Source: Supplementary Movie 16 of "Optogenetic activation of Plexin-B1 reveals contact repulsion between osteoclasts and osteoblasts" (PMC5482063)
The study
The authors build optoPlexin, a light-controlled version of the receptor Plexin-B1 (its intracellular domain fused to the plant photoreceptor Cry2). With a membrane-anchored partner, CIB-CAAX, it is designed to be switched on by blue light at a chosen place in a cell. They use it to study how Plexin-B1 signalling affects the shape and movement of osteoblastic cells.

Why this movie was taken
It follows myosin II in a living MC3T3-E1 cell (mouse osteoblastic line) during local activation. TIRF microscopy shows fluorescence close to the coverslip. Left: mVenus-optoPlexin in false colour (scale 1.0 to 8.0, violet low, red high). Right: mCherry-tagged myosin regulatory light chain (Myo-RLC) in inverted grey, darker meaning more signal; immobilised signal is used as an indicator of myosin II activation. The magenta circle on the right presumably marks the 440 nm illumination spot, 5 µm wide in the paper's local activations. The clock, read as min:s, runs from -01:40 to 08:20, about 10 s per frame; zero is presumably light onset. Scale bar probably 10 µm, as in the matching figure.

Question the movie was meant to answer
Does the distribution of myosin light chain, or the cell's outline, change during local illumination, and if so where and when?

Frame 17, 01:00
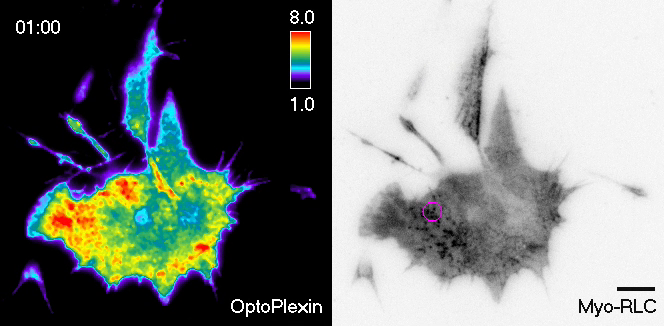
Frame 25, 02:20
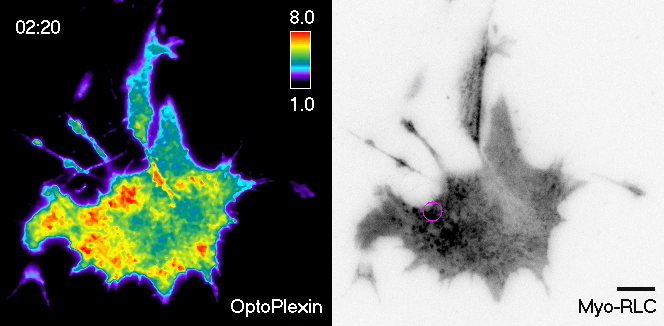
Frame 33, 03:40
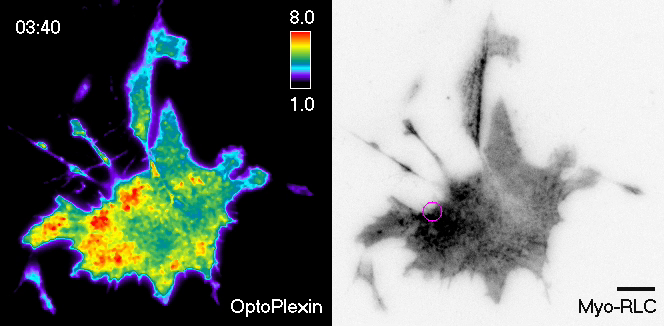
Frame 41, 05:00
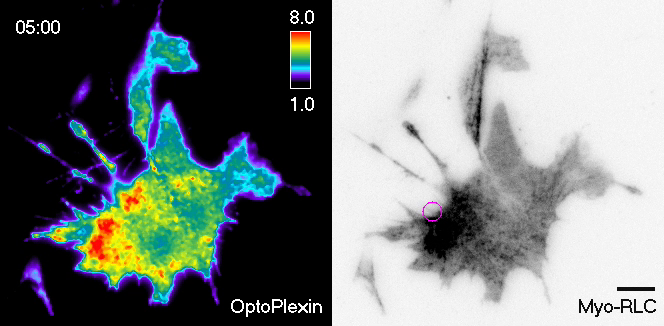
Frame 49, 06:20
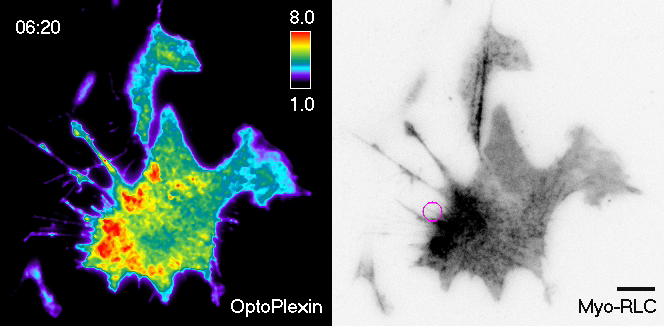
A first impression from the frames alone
The opposite side starts spreading before the illuminated lobe retracts. Frames: the opposite spikes fill out from about 02:10, when the lobe tip is still creeping outward. The tip stalls by 03:40 and withdraws later, although the neck and flanks have already narrowed. Inference: retraction of the front does not supply the trigger. A faster long-range cue could, such as pressure or cortical flow from the myosin zone, a fall in membrane tension, or relief of competition for Rac activators. The delay of about two minutes from light onset seems long for simple pressure transmission, but suits gradual redistribution of components. Coincidence remains possible.

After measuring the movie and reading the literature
Far side spreads before lit tip pulls back
In this one cell the far side starts spreading before the tip of the lit lobe pulls back but after the edge beside the light has begun to retract, and in two other cells the far side sped up even before that, so the films do not settle what triggers it.

What did not hold comes first. The order 'local retraction, then distal spreading' is found in 1 of 3 optoPlexin movies measured. In S11 the distal protrusion speeds up at 25 s, before area around the spot turns over at 105 s. In S20 the bud starts growing between -15 and 25 s, with no clear local loss until after about 260 s. A cell lacking RhoGEF binding (S13), with no net local retraction by 260 s, also accelerates distally at 145 s. Causation was not testable: there is no Rac, tension or flow readout, and I examined no ROCK-inhibitor movie.

In the movie under review (one cell), the first reader's timing is largely right. The spiky margin is flat for almost two minutes after light and turns upward at 115 s (110-120); 7 of 8 thresholds over two channels give 120-130 s, and the spikes visibly fill in. The lobe tip is furthest out at 160 s and withdraws from about 220 s. Across three optoPlexin movies, distal growth precedes tip or net lobe withdrawal in 3 of 3. Completed withdrawal is therefore not the trigger.

The title's wider claim, that the far side moves before the lobe retracts, does not hold for this cell. The edge beside the spot recedes from 65-85 s, myosin rises from 65-75 s, and area in the authors' 50-um circle turns at 65-70 s, about 30-50 s before distal spreading. This is fragile: early loss is 1-3%, steep loss starts after 170 s, and two mask versions put the peak at 140-160 s. The tip also brakes at 70 s, but the delPBD lobe slows similarly, so I do not count that as retraction.

The source paper covers the core. It reports protrusion 75 s after initiation of retraction on average, with retraction first in every plotted pair (n = 11), the same order after osteoclast contact, and a timeline. The authors told a reviewer that distal protrusions arise in the long interval between the start and completion of retraction. Fig. 6c shows this same cell without its timing.

Known parallels include Dictyostelium leaving a repellent, with myosin, retraction, then protrusion, and Rho-driven cortical flow activating distal Rac in other cells. What is left is modest: where retraction is measured decides the order, and two further cells do not follow the published order, with pre-existing buds and coincidence as live explanations.

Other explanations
1. Distal spreading is released by a cue that does not need local retraction (first reader's reading), about 15%. FOR: in S11 and S20 distal growth speeds up before local area loss; in S16 it precedes steep loss. AGAINST: in S16 flank retraction and myosin come 30-50 s earlier; in S20 growth starts at or just before light, too early for a light response at some thresholds; both buds pre-existed. Tension, pressure, cortical flow and redistribution are not distinguishable here.
2. Coincidental spontaneous protrusion or ordinary front switching, about 15%. FOR: S20 timing above; the delPBD cell S13, with no net local retraction by 260 s, accelerates distally at 145 s (140-150; 6.6 to 32 um2/min), close to the S16 delay. AGAINST: the S16 margin was losing area before light, stayed flat for 2 min, then turned sharply; the paper states that distal protrusions failed to form in all cases without retraction. S13 as measured here does not fit that statement neatly.
3. Segmentation, TIRF or display artefact, under 2% for S16: two channels and 7 of 8 thresholds agree, and lamellae are visible.

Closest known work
NEAREST: PMC5482063 (source, opened by passages): same cell, tool and general order. Left as new: only regional timing within one lobe, and two cells whose distal acceleration precedes local area loss.
PMC5863766 (opened by passages): Dictyostelium and a repellent; myosin bias, rear retraction, then opposite protrusion about 16 s later. Same order as S16; different cell and faster.
PMC13279283 (opened by passages): local Rho contractility triggers distal Rac through cortical flow and phosphoinositides; same long-range idea, tested directly, no plexin in the passages read.
PMC4552721 (abstract opening only): neural crest contact inhibition; cited by the reviewer for protrusion before separation.
PMC12113259 (abstract opening only): optogenetic RhoA GEF, retraction or protrusion on recruitment.

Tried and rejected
My first version called the inference 'not supported' and treated S11 and S20 as uninformative; fitting them showed the opposite order, so this is withdrawn. Tip braking is no longer counted as retraction, because the delPBD lobe also slows. Hole-filled masks gave false area jumps. A small-circle myosin measure was erratic. S20 at the strict threshold merges with another object after about 230 s, and lobe and bud areas at the loose threshold are unusable after about 320 s. Folders other7, other9 and other11, present without my opening them, were glimpsed in a check and not counted.

